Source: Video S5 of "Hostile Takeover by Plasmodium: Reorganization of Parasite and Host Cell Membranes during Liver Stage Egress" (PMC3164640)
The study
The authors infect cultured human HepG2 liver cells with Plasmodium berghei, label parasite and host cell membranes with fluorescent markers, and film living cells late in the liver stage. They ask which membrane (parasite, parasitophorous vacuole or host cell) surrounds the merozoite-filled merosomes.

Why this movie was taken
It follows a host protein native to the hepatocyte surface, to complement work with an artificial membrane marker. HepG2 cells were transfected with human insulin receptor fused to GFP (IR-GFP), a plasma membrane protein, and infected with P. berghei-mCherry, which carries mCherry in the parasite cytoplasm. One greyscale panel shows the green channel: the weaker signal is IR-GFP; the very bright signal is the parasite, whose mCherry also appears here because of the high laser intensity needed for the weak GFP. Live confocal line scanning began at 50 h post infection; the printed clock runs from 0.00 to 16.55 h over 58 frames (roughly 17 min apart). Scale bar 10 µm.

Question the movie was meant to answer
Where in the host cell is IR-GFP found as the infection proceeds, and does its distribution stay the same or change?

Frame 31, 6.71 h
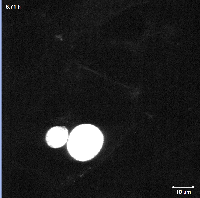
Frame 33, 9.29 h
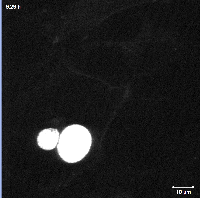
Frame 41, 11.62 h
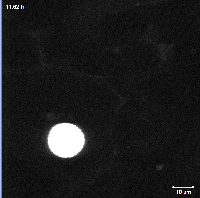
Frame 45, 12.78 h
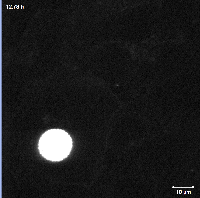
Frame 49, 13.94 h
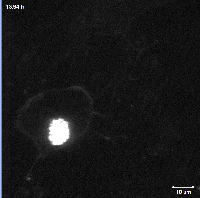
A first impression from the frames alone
Two separate parasite bodies become one within one frame interval and round into a sphere. Frames: the bodies keep a dark cleft for over 9 h. They pivot against each other at about 7.8-8.7 h. The cleft is gone by 9.58 h, leaving a waisted body that rounds over about 2 h. Established: a hepatocyte can hold more than one liver-stage parasite, normally each in its own vacuole. Inference: vacuoles of neighbouring parasites may have fused, lobes of one schizont may have drawn together, or one body slid over the other. The waist relaxing gradually into a sphere is what surface tension would do to one shared compartment, so it favours joining over simple overlap. Saturation and the single plane prevent proof.

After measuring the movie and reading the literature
Two malaria parasite bodies appear to merge
In the one liver cell filmed, two touching malaria parasite bodies that had stayed visibly separate for over nine hours became a single outline within about 17 minutes and rounded into a ball, about four hours before the parasite mass broke up; whether two vacuoles truly fused was not tested.

A liver-stage malaria parasite grows as one multinucleate body in a vacuole, divides its membrane among merozoites, and only then does the vacuole membrane break (source paper). This movie holds one infected cell with two parasite bodies, about 17 and 10 um wide. Everything below rests on that single cell.

No decisive test is possible here: the film is one saturated plane with no vacuole marker. The one quantitative test available went against simple fusion. If two spheres joined at constant volume the section should reach about 1202 pixels; it settles at 1014-1042, no more than the large body alone.

What is seen is clear. Two lobes are present in 33 of 33 frames up to 9.29 h, and the unsaturated inset at 0 h shows a dark gap. By 9.58 h the cleft is gone, on a regular clock. The notch falls from 5.1 to 2.0 to 1.0 pixels, eccentricity from 0.77 to 0.33 by about 11 h, and one ball persists until about 13.4 h, when it breaks into visible merozoites.

Joining is favoured over sliding because the waist broadens instead of the small section shrinking away, the small end retracts about 7 um against about 1.5 um at the other end, and the edge is not blurred at the joining frame. Counting against it, overlapping discs fit the joined outlines well, and the edge widens afterwards, as it would if the plane had left the equator. I put real joining at about 72%.

Two fused vacuoles and one lobed parasite drawing together are almost equally likely. The cleft in the movie never becomes dark, so a hidden neck is possible. The edge of the large body looks bumpier from the joining frame, which may mean merozoites had formed, but early frames reach similar values through curvature. Cause and mechanism are therefore untested.

The paper prints the two-body and later one-body stills in Figure S2B but no comment was found. None of five other movies shows two bodies in sampled frames. The nearest paper opened reports vacuole fusion in Leishmania-infected macrophages. Ten searches found no Plasmodium liver-stage case, though an abnormal form named in one paper could not be checked. A two-colour z-stack with a vacuole marker would decide.

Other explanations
1. One lobed parasite (or two parasites sharing one vacuole), lobes linked above or below the plane, drawing together: about 35%. For: the cleft is never dark in the movie; texture changes in one frame; no membrane fusion needed. Against: clear gap in the unsaturated inset at 0 h, a cleft for 33 of 33 frames, pivoting. Not excluded.
2. Small body slid over or under the large one: about 22%. For: final area (1014-1042) equals the large body alone (1049); outlines fit overlapping discs; edge widens later. Against: in an optical section a departing body should shrink apart, whereas the waist broadens and the fitted small radius rises 11.3, 12.9, 14.0, 15.0 px (this fit becomes degenerate as the discs coincide). Only one ball's worth of merozoites is seen later, in one plane.
3. Vacuole rupture and mixing in host cytoplasm: about 5%. Against: in Video S2 merozoites loosen and disperse, while here a compact ball persists about 4 h.
4. Splice, missed time or display artefact: about 1%. Clock regular, intermediates in later frames. An 8 px field shift occurs between 32 and 33, before the event, with the cleft intact.

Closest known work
Nearest, opened in passages: PMC2998430, Leishmania vacuoles in coinfected macrophages by live imaging. Same: separate vacuoles in one host cell touch and, for some stages, fuse; it cites zymosan phagosomes touching Leishmania vacuoles for hours and then fusing within minutes, similar tempo. Differs: Leishmania phagolysosome-like vacuoles, with parasite and lysosome labels that prove sharing. Left as new here: only a possible example in a Plasmodium liver stage, unproven.
PMC3164640, source, opened: same cell, change not described.
PMC4364735, opened in passages: live P. berghei merozoite formation and vacuole rupture; no vacuole joining in passages read. It excludes abnormal 'merofusosomes', citing PMC3627671, which could not be opened; whether that bears on this event is unchecked.
PMC3861531, PMC5388802, PMC3515443, opened in passages: segmentation, egress, parasites without a vacuole membrane; no joining in passages read.
PMC3164628, abstract only: describes the apicomplexan vacuole as non-fusogenic.

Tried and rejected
Volume accounting: came out against simple fusion of two spheres (1014-1042 px against 1202 predicted). Centre-of-mass shift of 3-5 px toward the small body matches the predicted 4.7 px, but spot tracking wanders by at least 2 px, so it is not relied on. My first statement that the far end stayed fixed was too strong: it moves about 3 px on average. Two-disc outline fit does not separate overlap from fusion. First roughness measure dominated by the waist; second confounded by curvature in frames 1-10. No second two-body cell in the other movies.

